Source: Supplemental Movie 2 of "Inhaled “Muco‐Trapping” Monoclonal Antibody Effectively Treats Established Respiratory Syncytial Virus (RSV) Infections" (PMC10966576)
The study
The authors make versions of motavizumab, an antibody against the respiratory syncytial virus (RSV) F protein, with different sugar (G0F) content on the Fc part. They test how these affect virus in human airway mucus and in infected animals.

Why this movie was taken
It is one of three movies of virus particles in mucus; the other two show untreated mucus and mucus with motavizumab lacking G0F. Here, going by the caption and text, motavizumab with elevated G0F was added to a final 1 µg/mL. The file number (s001) does not match the caption number, so the treatment is not fully certain. Purified, fluorescently labelled RSV-A2 virions (yellow in this file) were mixed into fresh mucus from endotracheal tubes of surgery patients; whether the donor was adult or pediatric is not stated. There is one panel. Filming was by widefield fluorescence, 100x objective, about 15 frames per second (66.7 ms per frame), about 20 s in total. Nominal pixel size is 0.156 µm, so the field is about 80 µm wide. No clock or scale bar is visible.

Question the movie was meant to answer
How do individual RSV particles move in airway mucus containing this antibody?

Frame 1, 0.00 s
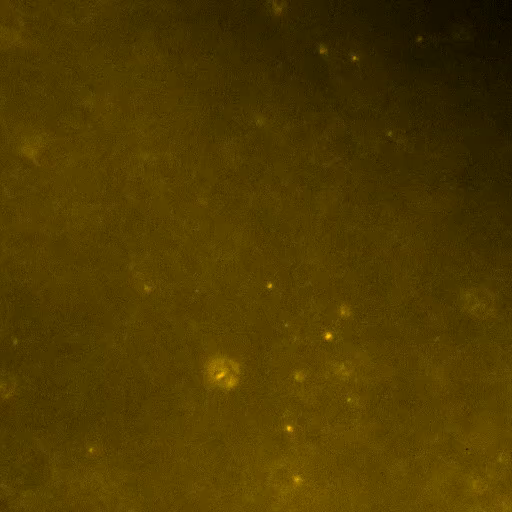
Airway mucus is a hydrated gel of mucin polymers, chiefly MUC5AC and MUC5B, with pores typically hundreds of nanometres wide. RSV virions, about 100–300 nm when roughly spherical and longer when filamentous, can slip through such pores if they do not stick. Motavizumab grips the viral F protein with its Fab arms, leaving its Fc outward. In other work, IgG Fc makes weak, brief, glycan-dependent contacts with mucins, so many antibodies on one virion could together tether it. G0F is a fucosylated Fc glycan lacking terminal galactose, and this experiment asks whether enriching it, probably the condition here, changes that tethering.

At this moment the labelled virions are sparse and scattered, with roughly a dozen compact puncta separated by many micrometres, so most can be followed individually. Their blurred size cannot distinguish single virions from small clumps. Fainter, broader spots are probably particles at other depths in the gel. One rounded body about 5–6 µm across, with a bright core, is far too large for a virion; it could be cell debris, an aggregate or a strongly defocused particle. Mucins and antibody are unlabelled, so binding must be inferred from motion. A free 200 nm particle in water would wander micrometres within seconds; a tethered one would jiggle in place. This single frame cannot tell which.

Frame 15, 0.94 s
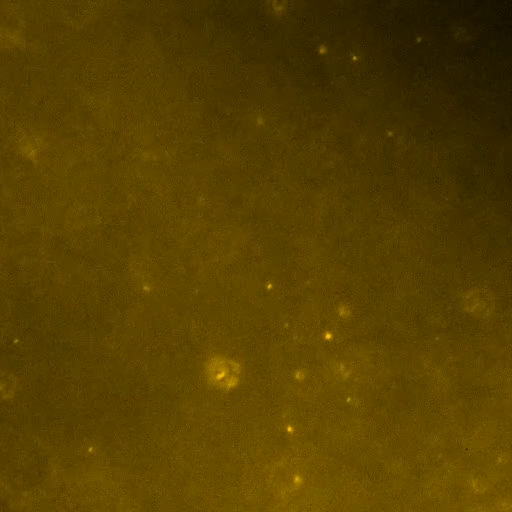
The virions are being held in place by the mucus over this first second. Every compact punctum I can follow, including the chain of bright ones below the field centre and the pair near the top edge, stays within roughly 0.1–0.2 µm of its starting point, close to what can be read from these frames. A free 200 nm particle in water would typically have wandered about 3 µm in this time, so effective mobility is probably at least a hundredfold lower.

The virions do not drift together, so there is no visible bulk flow of the gel. The large rounded body also stays put, as expected if it is too big for the mesh.

Many weak Fc–mucin contacts, each brief but rarely all released at once, could hold virions this way. Tight pores, direct virus–mucin sticking or the donor's own anti-RSV antibodies could too, so only the untreated and G0F-lacking movies can assign the cause. One second also cannot exclude slow escape.

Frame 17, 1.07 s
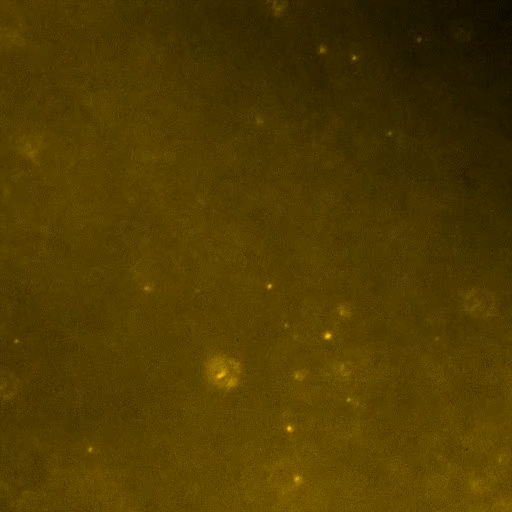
The mucus still holds the virions in place, and nothing visibly changed in these 0.13 s. The virions below and above the field centre, sharp and dim alike, stay within about 0.1 µm of where they were, whereas a free 200 nm particle in water would typically have moved about 1 µm even in this short time. No virion shows a rattle larger than this, as a loosely caged particle in a roomy pore might.

The slight fading of some particles comes with a dimmer background, so it does not indicate virions leaving the focal plane.

The confinement therefore shows at short times as well as over a full second, as expected if virions are bound to the mesh or tightly caged by it. It does not tell these two apart, nor show that G0F is responsible.

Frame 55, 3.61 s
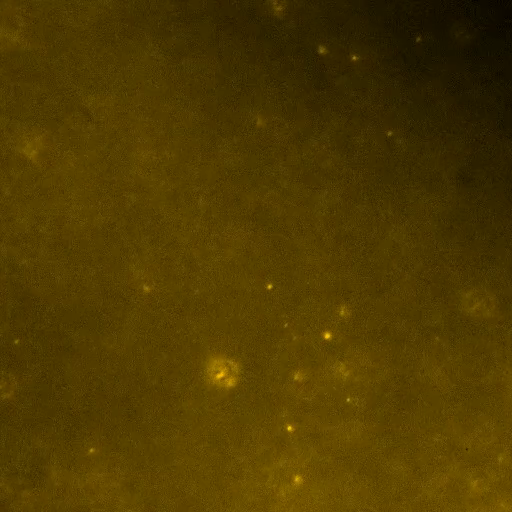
The mucus keeps its grip on the virions for another 2.5 s, with no visible escape. The sharp virions in the chain and the pair near the top edge remain within about 0.1 µm of their earlier positions, whereas a free 200 nm particle in water would typically have travelled nearly 5 µm. Waiting longer has not produced larger displacements, so the limit on mobility tightens to probably several hundredfold below water or lower. This fits virions held in an elastic mesh better than slow wandering through a merely viscous fluid.

The isolated virion in the lower left is the least tightly held, having shifted by about 0.2 µm, possibly on a looser tether or in a roomier pore. Its neighbours do not move with it, so this is not shared drift.

If brief Fc–mucin contacts do the holding, each virion probably has several, so that one release rarely frees it. Caging or direct sticking would look the same here.

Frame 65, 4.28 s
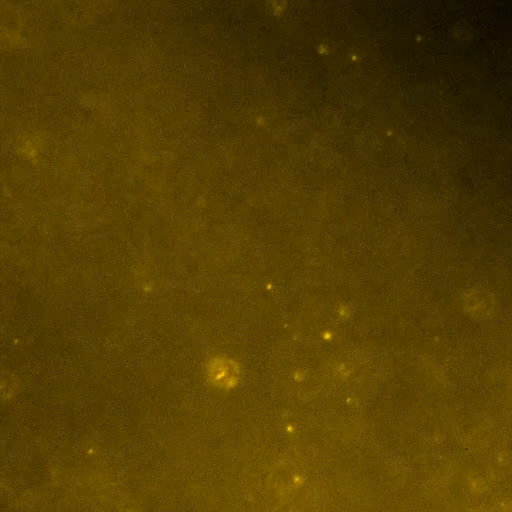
The mucus still holds the virions, with no escape or drift in this 0.67 s. The sharp virions of the chain stay within about 0.1 µm of their positions, while a free 200 nm particle in water would typically have moved more than 2 µm. The isolated virion in the lower left moves by another 0.1–0.2 µm, and now sits about 0.3 µm from where it was at the start. So slow a shift fits a flexible tether or yielding mesh, but slow escape is not yet excluded for this one virion.

Several faint, ring-like spots, such as the one near the right edge, are probably particles out of focus at other depths. They too keep their positions and approximate size, so confinement probably extends through the gel's depth, and micrometre-scale vertical movement is unlikely. Stable confinement still cannot separate Fc–mucin tethering from caging or direct sticking.

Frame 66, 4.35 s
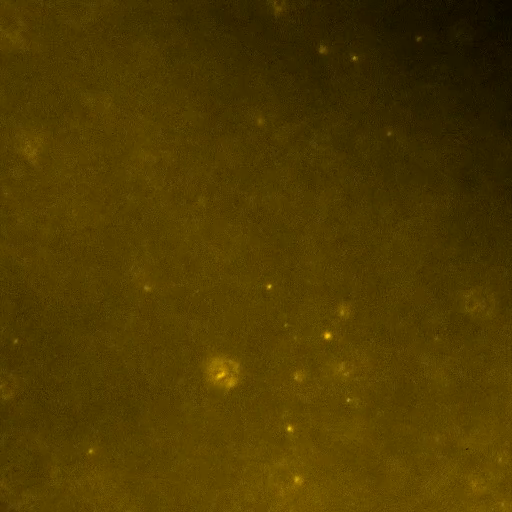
The mucus still holds the virions, and nothing visibly changed over this single frame interval of about 67 ms. The virions in the chain, the isolated one in the lower left and the dim ones toward the upper right all stay within about 0.1 µm, whereas a free 200 nm particle in water would typically have moved about 0.8 µm. The slight loss of brightness in the upper right is shared by the background, so it does not show virions leaving focus.

This short step bears on the idea of rattling in a roomy pore. At water-like speed, a virion would cross a few hundred nanometres in milliseconds, and much of that motion would average out within an exposure. The lower-left virion's shift of about 0.3 µm since the start built up over seconds, so it more likely reflects slower motion, such as flexing of the mesh or rebinding nearby, than free rattling. Neither identifies Fc–mucin contacts as the cause.

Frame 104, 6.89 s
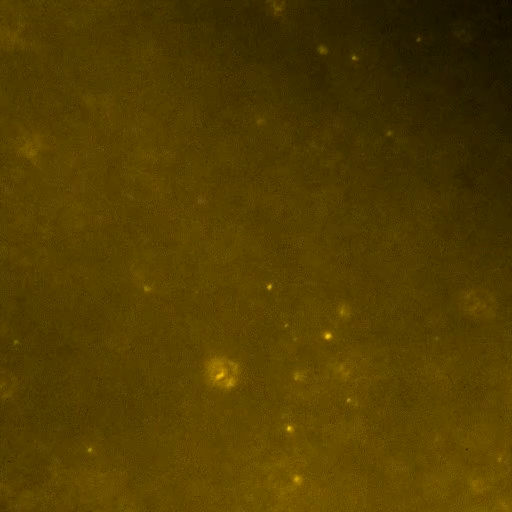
The mucus holds the followed virions for another 2.5 s, but it does not hold every particle. The sharp virions in the chain and the pair near the top edge stay within about 0.1 µm, whereas a free 200 nm particle in water would typically have travelled almost 5 µm. The isolated lower-left virion moves back by about 0.25 µm toward its starting site, as expected if its anchor is flexible.

At about 5.5 s a very faint particle comes into view to the left of the large rounded body, roughly 15 µm away, probably from another depth. It then wanders about 0.8 µm in 1.4 s while its brighter neighbours stay put. It could be a small or weakly labelled virion, or a labelled fragment carrying too little F to bind many antibodies.

If it is comparable in size to the virions, pores here let such particles pass slowly, and the others are more likely tethered than caged. If it is smaller, caging remains possible. Fast virions may also be missed, because they would blur within an exposure.

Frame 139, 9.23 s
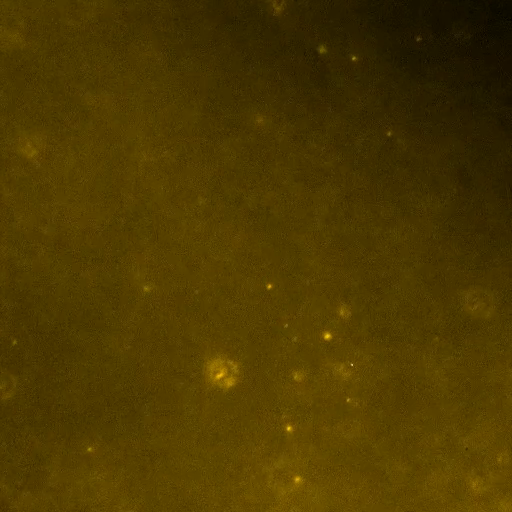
The mucus holds the sharp virions for another 2.3 s, with no visible release. Those in the chain and the isolated one in the lower left stay within about 0.1 µm, while a free 200 nm particle in water would typically have moved about 4.5 µm. Two dimmer particles, one near the left edge and one in the upper centre, differ by about 0.2 µm, consistent with local give in the mesh. The faint mobile particle keeps wandering, by up to about half a micrometre, and ends near where it began, so its freedom is limited too.

A sharp point next to a blurred particle right of the chain appears only in the current frame. It is narrower than the virions' blurred images, so it is probably detector noise rather than an arriving virion.

Free virions could diffuse across a 10 µm mucus layer in tens of seconds. In a living airway, lasting confinement would give mucociliary transport time to carry them away before they reach the epithelium. This movie shows only the confinement, not its cause.

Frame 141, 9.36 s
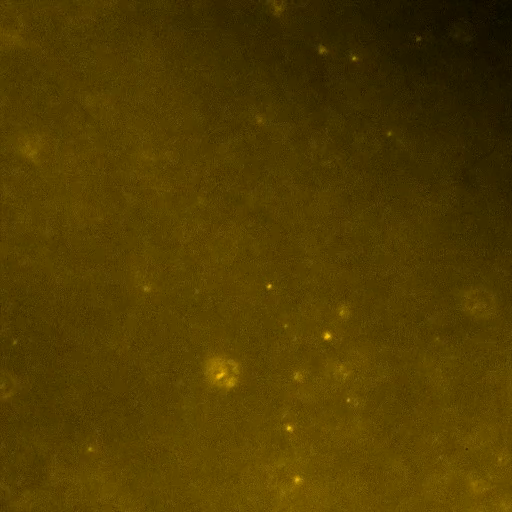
The mucus still holds the virions, and nothing visibly changed over these 0.13 s. The sharp virions in the chain, the pair near the top edge and the isolated one in the lower left stay within about 0.1 µm, whereas a free 200 nm particle in water would typically have moved about 1 µm. The dimmer upper-centre virion, which had differed by about 0.2 µm in the last note, also stays where it was. That shift therefore probably reflects slow give in the mesh rather than fast rattling.

The sharp point beside the blurred particle is gone within one frame, which supports detector noise, although a fast particle cannot be strictly excluded.

No virion shows a release-and-recapture excursion in this short window, but one shorter than an exposure would be missed. Several simultaneous Fc–mucin contacts, tight caging or direct sticking would all look like this.

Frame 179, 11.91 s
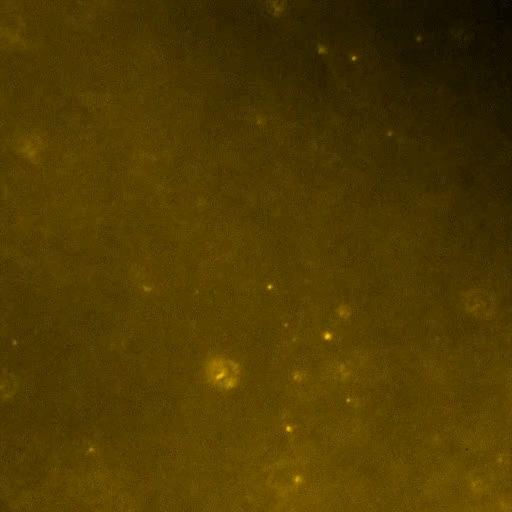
The mucus holds the sharp virions for another 2.55 s, while the faint mobile particle goes on creeping. Most sharp virions in the chain and near the top edge stay within about 0.1 µm, whereas a free 200 nm particle in water would typically have moved nearly 5 µm. The isolated lower-left virion shifts by about 0.2 µm, within the range it has covered before. The faint particle moves about 1 µm, many times farther than the held virions but well short of free diffusion, so the gel slows it without pinning it.

About a dozen virions followed for nearly 12 s without release suggest an average hold of roughly 45 s or longer, if release is random and brief recapture is ignored. Multivalent tethering is plausible here: 1 µg/mL is about 7 nM antibody, well above the sub-nanomolar affinity reported for motavizumab and F. Each virion could therefore carry many Fc tails, unless donor antibodies already occupy some F sites. The movie shows neither this loading nor a G0F effect.

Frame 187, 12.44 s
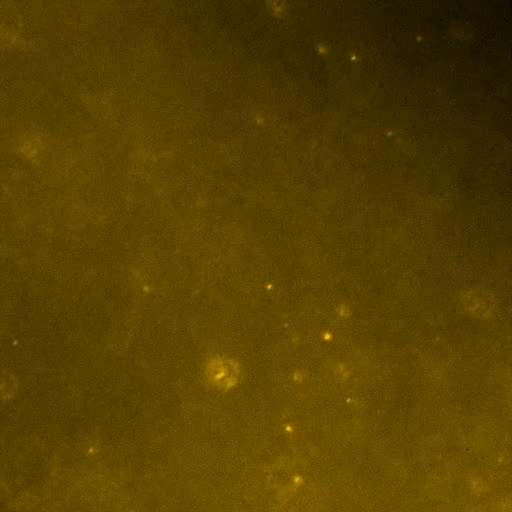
The mucus still holds the sharp virions over these 0.53 s. Those in the chain, the pair near the top edge and the small one at the left edge stay within about 0.1 µm throughout, whereas a free 200 nm particle in water would typically have moved about 2 µm. The isolated lower-left virion also stays within about 0.1 µm. The faint mobile particle shifts by about 0.5 µm in the same half second, so the stillness of its neighbours is not a limit of what can be seen.

No sharp virion leaves its site and comes back. If weak Fc–mucin contacts are the anchors, they probably turn over one at a time while others on the same virion keep hold, rather than all letting go and recapturing it, although an excursion shorter than an exposure or smaller than about 0.1 µm would be missed. Virions stuck directly to mucins or tightly caged would also behave this way, so the cause remains open.

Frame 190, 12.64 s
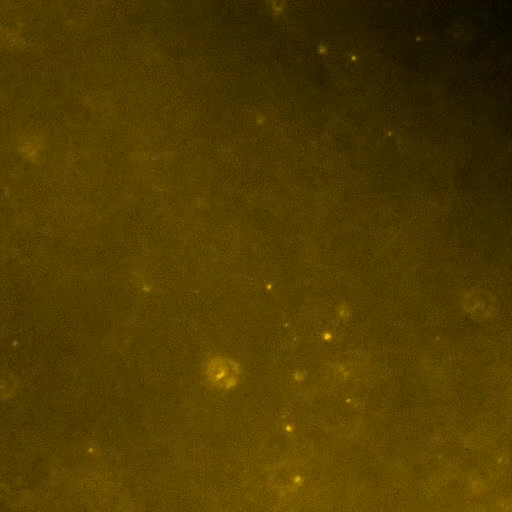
The mucus still holds the virions, and nothing changed for them over these 0.2 s. The sharp virions in the chain, the pair near the top edge and the isolated one in the lower left stay within about 0.1 µm, whereas a free 200 nm particle in water would typically have moved about 1.3 µm. One blurred particle between the chain and the large rounded body differs by perhaps 0.2 µm, but its soft outline makes that no more than reading error. The faint mobile particle moves by about 0.3 µm, keeping to its slow wander.

If antibody is doing the holding, its two ends probably work on very different timescales. In other work, motavizumab leaves F very slowly, over far longer than this movie, so the Fab end should stay attached throughout. Any loosening would then come from the weak Fc–mucin end, where a G0F effect would act. The lack of release fits enough Fc contacts per virion, but equally fits caging or direct sticking.

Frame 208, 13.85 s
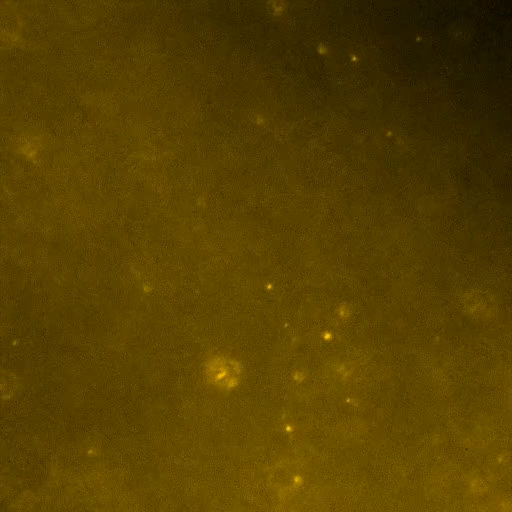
The mucus holds the sharp virions for another 1.2 s, with no escape or shared drift. Those in the chain and the pair near the top edge stay within about 0.1 µm, whereas a free 200 nm particle in water would typically have moved about 3 µm. The isolated lower-left virion shifts by about 0.25 µm and becomes dimmer and softer while its neighbours do not, so it has probably also moved slightly in depth on a flexible anchor. It has returned from a similar offset before, so this is not yet a release. The faint mobile particle moves about 0.8 µm.

The sharp virions jitter by only about 0.02 µm from frame to frame. If thermal motion is what the anchors resist, that needs a restraint of roughly 0.7 pN/µm if exposures nearly fill each frame and blur fast motion, or about 10 pN/µm if they are brief. A mesh with an elasticity of a few tenths of a pascal to about 5 Pa could supply it. Ordinary mucin gel may therefore suffice once virions are attached or caged; the confinement does not require unusually strong Fc–mucin bonds, or show that G0F adds any.

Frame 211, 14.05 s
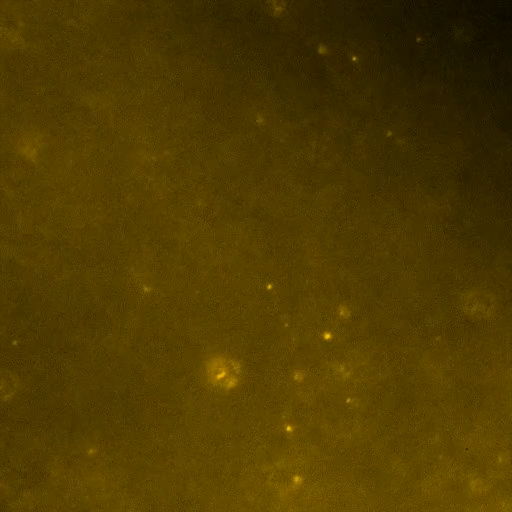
The mucus still holds the virions, and nothing visibly changed for them over these 0.2 s. The sharp virions in the chain, the pair near the top edge and the dim one toward the upper right stay within about 0.1 µm, whereas a free 200 nm particle in water would typically have moved about 1.3 µm. The dim virion's slight fading is shared by the background around it, so it does not show a change in depth.

The isolated lower-left virion, offset and softened in the last note, neither snaps back nor moves on by more than about 0.1 µm. A virion held by even a soft spring in watery fluid would return within a few milliseconds. The persistence of its offset therefore suggests that the anchoring mesh itself shifted slowly, or that the virion was recaptured nearby. Either could occur with Fc–mucin tethers, caging or direct sticking.

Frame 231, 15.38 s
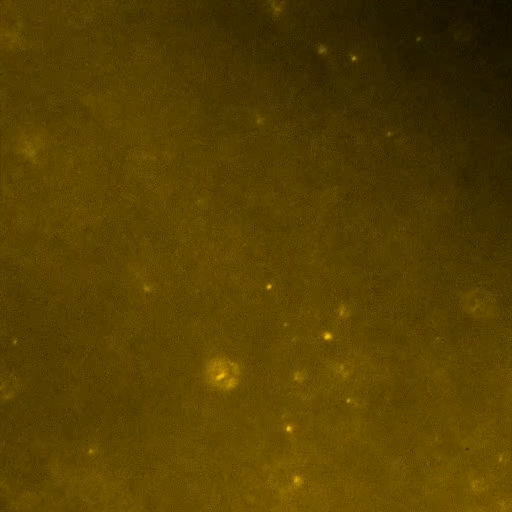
The mucus keeps holding the sharp virions for another 1.3 s, with no release or shared drift. All of them, including the lowest in the chain, stay within about 0.1 µm, whereas a free 200 nm particle in water would typically have moved more than 3 µm. The lower-left virion has regained some brightness and sits within about 0.1 µm of its last position, so it was not starting an escape. The faint mobile particle fades almost from view, probably by drifting in depth.

A dozen virions held for over 15 s raises the lower limit on the average hold to about 60 s, under the same assumptions as before. In cervicovaginal mucus, gel slows free IgG by only about 10–20% [PMC4928780], so each Fc probably contacts mucin perhaps a tenth of the time. A virion that moved as in water whenever detached could stay within 0.2 µm for 15 s only if detached about 0.03% of the time. That would need nearly 80 independent Fc contacts, a demanding number, so caging or direct sticking may contribute.

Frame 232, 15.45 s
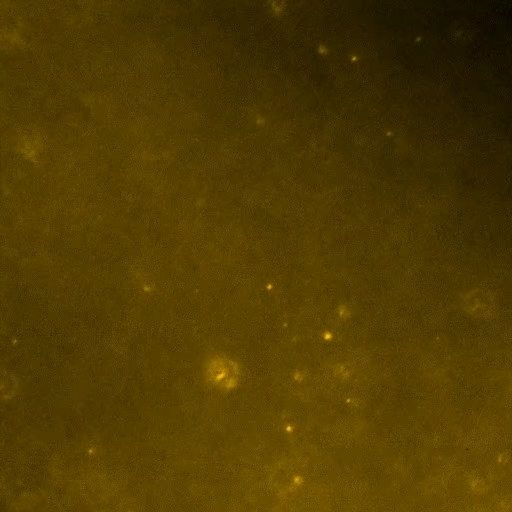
The mucus still holds the virions, and nothing visibly changed over this single frame interval. The sharp virions in the chain, the pair near the top edge and the isolated one in the lower left stay within about 0.1 µm, whereas a free 200 nm particle in water would typically have moved about 0.8 µm. The dim virion toward the upper right also keeps its place, and its surroundings dim with it.

Two things would lower the nearly 80 Fc contacts estimated for a virion that moves as in water when detached. The study's other two movies show virions in mucus moving roughly ten times slower than in water; if that applies here, about 55 would do. A virion already held may also gain further contacts more readily: a model of antibody trapping of herpes virus in cervicovaginal mucus needed such cooperation, with some 20 or more antibodies per virion, to explain why virions almost never switched state within 20 s [PMC6764938]. The stability here resembles that, but does not prove the same mechanism.

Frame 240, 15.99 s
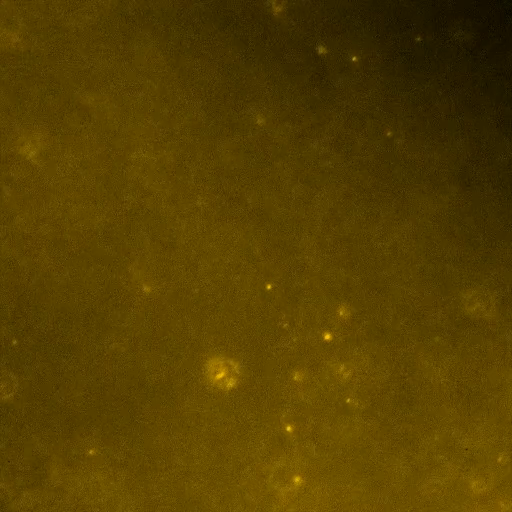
The mucus still holds the sharp virions over these 0.53 s. Those in the chain and the pair near the top edge stay within about 0.1 µm, whereas a free 200 nm particle in water would typically have moved about 2 µm. The isolated lower-left virion differs by 0.1–0.2 µm, within its earlier scatter. The faint mobile particle becomes visible again about half a micrometre from where it faded, which fits slow wandering in and out of focus, if it is the same particle.

Confinement also limits another antibody action. IgG has two Fab arms and could cross-link virions into clumps, but virions must first meet. The sharp ones here stay micrometres apart and none merge, so any clumps probably formed during mixing, before the gel held them. Tethering, caging and direct sticking would all prevent such meetings, so this does not identify the cause.

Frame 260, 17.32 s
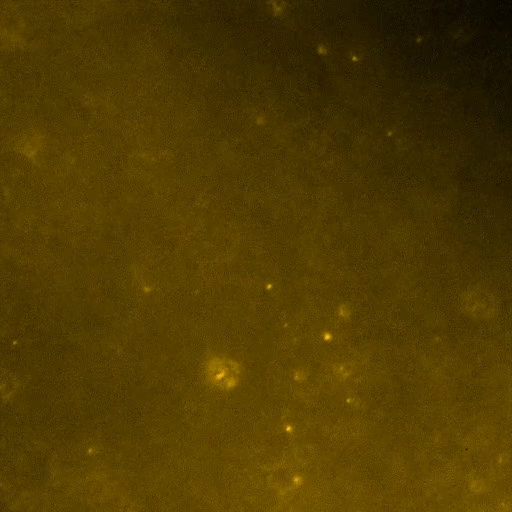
The mucus still holds the sharp virions, with no escape or shared drift in these 1.3 s. Those in the chain and the pair near the top edge stay within about 0.1 µm, whereas a free 200 nm particle in water would typically have moved over 3 µm. The isolated lower-left virion differs by about 0.2 µm, within its earlier scatter. The faint mobile particle moves about 0.6 µm, farther than any held virion.

The large rounded body also keeps its position and its bright core, although a free body that size in water would drift only about 0.6 µm. Its stillness is therefore weaker evidence about the gel than the virions' stillness.

The contrast between neighbours argues against a gel that simply stops everything. It fits particles differing in how many contacts they make, or in size, or regions of the gel differing in pore width. Antibody tethers, caging and direct sticking could each produce such a mixture, so Fc–mucin binding is not singled out.

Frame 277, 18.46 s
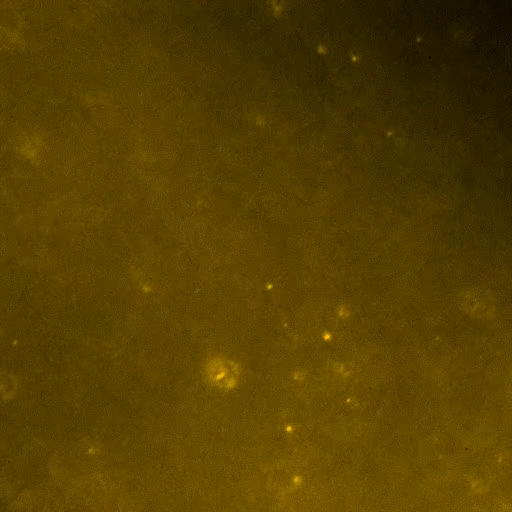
The mucus still holds the sharp virions, with no escape or shared drift in these 1.1 s. Those in the chain and the pair near the top edge stay within about 0.1 µm, whereas a free 200 nm particle in water would typically have moved about 3 µm. The isolated lower-left virion moves only about 0.1 µm sideways but becomes dimmer and broader again, which fits another small shift in depth. The faint mobile particle moves about 0.7 µm.

About a dozen virions held for over 18 s raises the lower limit on the average hold to about 70 s, under the same assumptions as before. This mucus has no beating cilia beneath it, which fits the lack of bulk flow. In the human trachea, cilia typically move mucus several millimetres per minute, so virions held this long would be carried a millimetre or more; transport is slower in the small airways. Fc-mucin tethers, caging or direct sticking would all give clearance that time, so the movie still does not show what G0F adds.

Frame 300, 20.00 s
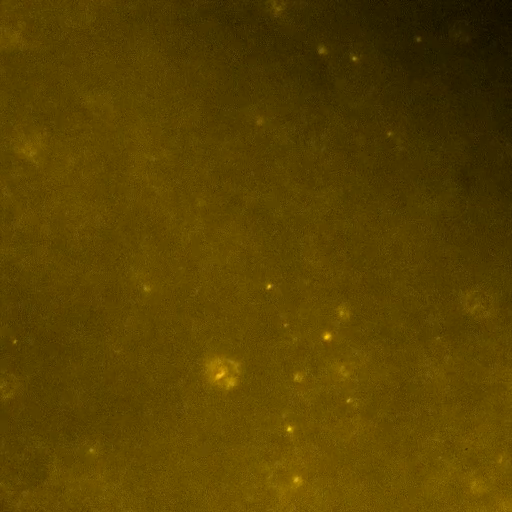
The mucus holds the sharp virions to the end of the movie, with no escape in these last 1.5 s. Those in the chain and the pair near the top edge stay within about 0.1 µm, and the isolated lower-left one within about 0.2 µm, whereas a free 200 nm particle in water would typically have moved about 3.7 µm. The faint mobile particle keeps wandering, and is now about 2.5 µm from where it appeared. About a dozen virions unreleased over 20 s put the average hold at about 80 s or more; fast virions could still be missed.

If G0F acts here, it would probably lengthen or strengthen each Fc-mucin contact. Doubling the fraction of time each Fc is bound, from 10% to 20%, would cut the nearly 80 contacts estimated earlier to about 36. Antibody-dependent tethering predicts freer virions without antibody and, if G0F matters, with G0F-lacking antibody. The study's other two movies fit this: virions there typically move 0.8–1.0 µm in one second, against about 0.1 µm or less for those held here. Caging or direct sticking alone would be expected in all three, unless the mucus samples differ.

